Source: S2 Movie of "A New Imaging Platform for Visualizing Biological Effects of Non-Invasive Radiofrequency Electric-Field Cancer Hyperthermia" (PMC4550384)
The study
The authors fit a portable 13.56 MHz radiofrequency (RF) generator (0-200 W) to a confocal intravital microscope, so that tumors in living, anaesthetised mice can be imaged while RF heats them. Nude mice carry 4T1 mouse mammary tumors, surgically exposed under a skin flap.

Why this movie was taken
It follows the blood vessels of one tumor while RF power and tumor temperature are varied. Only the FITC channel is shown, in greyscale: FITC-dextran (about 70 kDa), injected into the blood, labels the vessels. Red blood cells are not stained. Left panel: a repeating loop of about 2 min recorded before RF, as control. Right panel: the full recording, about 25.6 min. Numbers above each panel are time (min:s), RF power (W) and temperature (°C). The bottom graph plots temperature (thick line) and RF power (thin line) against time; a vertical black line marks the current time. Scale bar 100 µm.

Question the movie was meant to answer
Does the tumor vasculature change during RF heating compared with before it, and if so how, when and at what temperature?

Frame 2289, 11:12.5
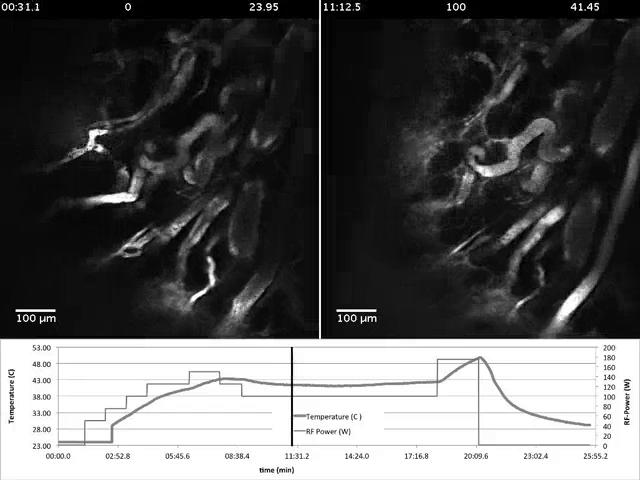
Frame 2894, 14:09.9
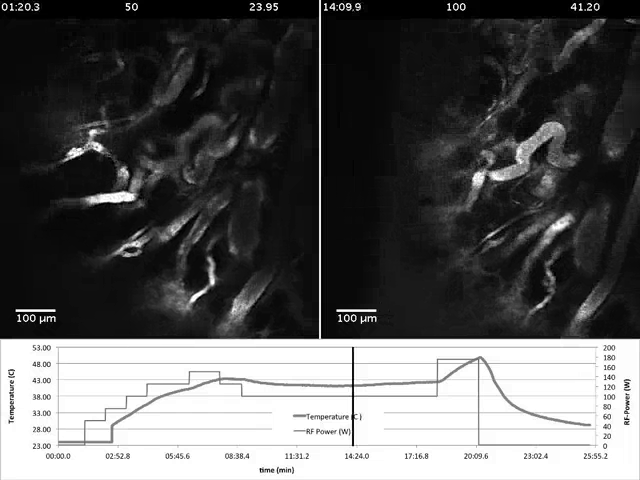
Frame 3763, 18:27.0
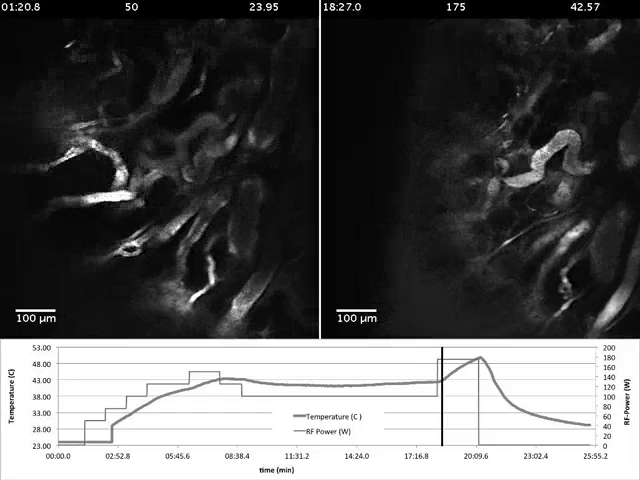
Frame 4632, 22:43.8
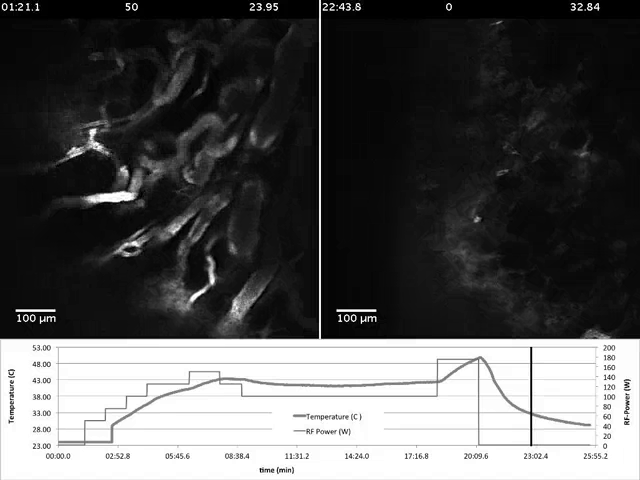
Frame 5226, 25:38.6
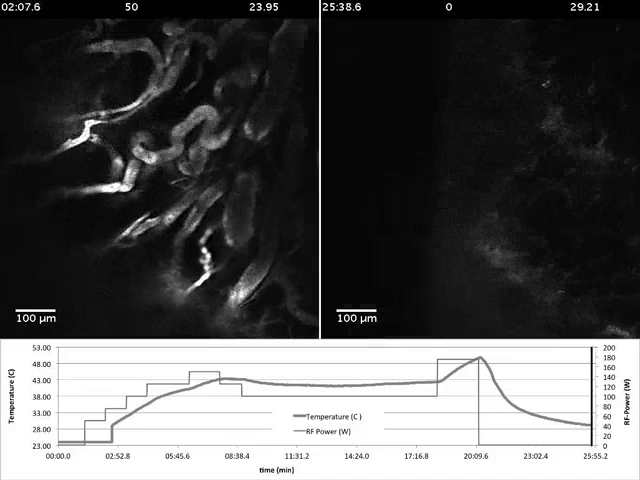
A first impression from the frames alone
Central vessel thins, turns granular and breaks up between about 45 and 48 °C. Seen: the central vessel is wide and smoothly filled at 18:27.0 and still wide at 19:01.2 (45.23 °C). By 19:46.4 (48.20 °C) only a short hooked remnant with granular patches beside it is visible, and the notes measure about 34 µm falling to 16-19 µm from 19:14.6. Known: strong heat can stack red cells, coagulate blood and collapse vessels. Inference: the dye column is probably being broken up by packed cells, clots or collapse, because the granular texture is unlike the earlier smooth fading with focus. Tissue sliding and changing depth could exaggerate the narrowing.

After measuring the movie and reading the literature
Heated tumor vessel segment abruptly narrows near 46 °C
As one mouse tumor was heated from about 45 to 46 °C, one stretch of a wide blood vessel lost over half of its dye-filled width within about 20 seconds, while the next bend narrowed less and a nearby vessel stayed full.

The tests that would settle the mechanism could not be run: there is no z-stack, and red cells, clots and vessel walls are unlabelled. What can be tested is whether the vessel really became thinner. In this one vessel, it very probably did.

For many minutes at about 41-45 °C the diagonal limb of the central vessel is a smooth tube of about 33 µm. Tissue sliding keeps changing the focal plane, so I compared only frames in which three surrounding landmarks matched frame 3853. The limb was at least 29.5 µm wide in 59 of 59 earlier matched frames and 11.5-12.8 µm in 4 of 4 later ones. Without that gate, all 9 measurable later frames fall below every one of 175 earlier measurements. Equally dim earlier frames stayed wide, so fading does not explain it.

Some measurements point the other way. In shallow views just before the change, the limb already measured 21.8-24 µm. Two later shallow frames match those views best, and there the loss is smaller, from about 22 to 15-17 µm. At matched depth the change lies between about 18:56 and 19:17, roughly 44.8-46.4 °C. Unmatched views suggest a shorter interval, 19:04 to 19:15.

The failure is segmental. The adjoining limb narrows from about 30 to 23 and then 18 µm, while a straight neighbour is neither narrower nor dimmer. The surviving bend is grainier than any earlier measurement in 12 of 13 later ones; the exception is frame 3925, already thin but still smooth. The neighbour shows no such rise, so compression alone is unlikely. I infer packed or halted red cells. Draining, compression, constriction and clotting remain open. 'Breaking up' describes mainly shallow views; at the matched plane the limb is a continuous thin line.

The abrupt pattern did not repeat in the one other movie that can test it. In S1, heated more slowly, the main vessel narrows gradually over many minutes.

The paper already reports narrowing above 41 °C, stagnation at 44 °C, coagulation and complete breakdown above 47 °C. Its Fig 6 skips the transition, and its last panel alone cannot separate collapse from movement. Reviews describe heat-induced stasis and collapse. What remains new is a depth-matched measurement, a narrow time window and a segmental pattern, in one vessel of one mouse. It refines a reported result.

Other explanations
1) Focus or tilt change: about 0.1 as the main cause. For: tissue slides and depth varies; shallow views narrow the limb to 21.8 µm. Against: the depth-gated result, 59 of 59 versus 4 of 4. A tilt affecting the vessel but not landmarks on its sides is not fully excluded.
2) Clot or packed red cells exclude dye while outer width is unchanged: about 0.25 (within the 0.85, as loss of open lumen). For: graininess; the authors report coagulation. Against: round dark profiles lie close beside the thin line (by eye), suiting true narrowing. Vessel walls are not labelled, so untested.
3) Active constriction versus compression or draining after an upstream block: cannot tell.
4) Bleaching or general dye loss: about 0.02. The neighbour is not dimmer at 3925-3961, and dim earlier frames stay wide.
5) Video compression: about 0.03 for width; perhaps 0.2 for texture, since the neighbour shows no rise.

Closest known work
PMC4550384 (opened, the source) is nearest: same movie and same general claim of narrowing, stagnation, coagulation and shutdown. Left as new: a depth-matched width measurement, a short time window and the segmental pattern.
PMC6356970 (passages opened, review): heat causes rapid vascular collapse, described mainly after heating; by analogy with vascular-disrupting drugs it lists leakage, raised interstitial pressure, collapse, red-cell stacking, coagulation. Same kind of outcome; no single-vessel timing in the passages read.
PMC8534089 (passages opened): keep below 43 °C to avoid stasis, vascular collapse and haemorrhage. Same idea; no such event measured in those passages.
PMC4927593 (opened by keyword): same platform, no relevant passage found.
PMC5347121, PMC4128615: listing only, not opened.

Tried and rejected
Whole-bend matching lost the vessel after frame 4015, so later widths are unused. Blurred or deep frames (3907, 3916, 3952, 3988) are not interpreted. Focus alone, dimming, bleaching and uniform tissue shrinkage were tested and not favoured. A window of 13 s was narrowed in confidence: its end frames do not pass the depth gate, so 21 s is stated. Early S1 width of 16 px is not trusted because of haze. Whether grains are stationary was not tested; frames 2.65 s apart cannot show flow. Nine searches found no single-vessel match in listed titles and openings.

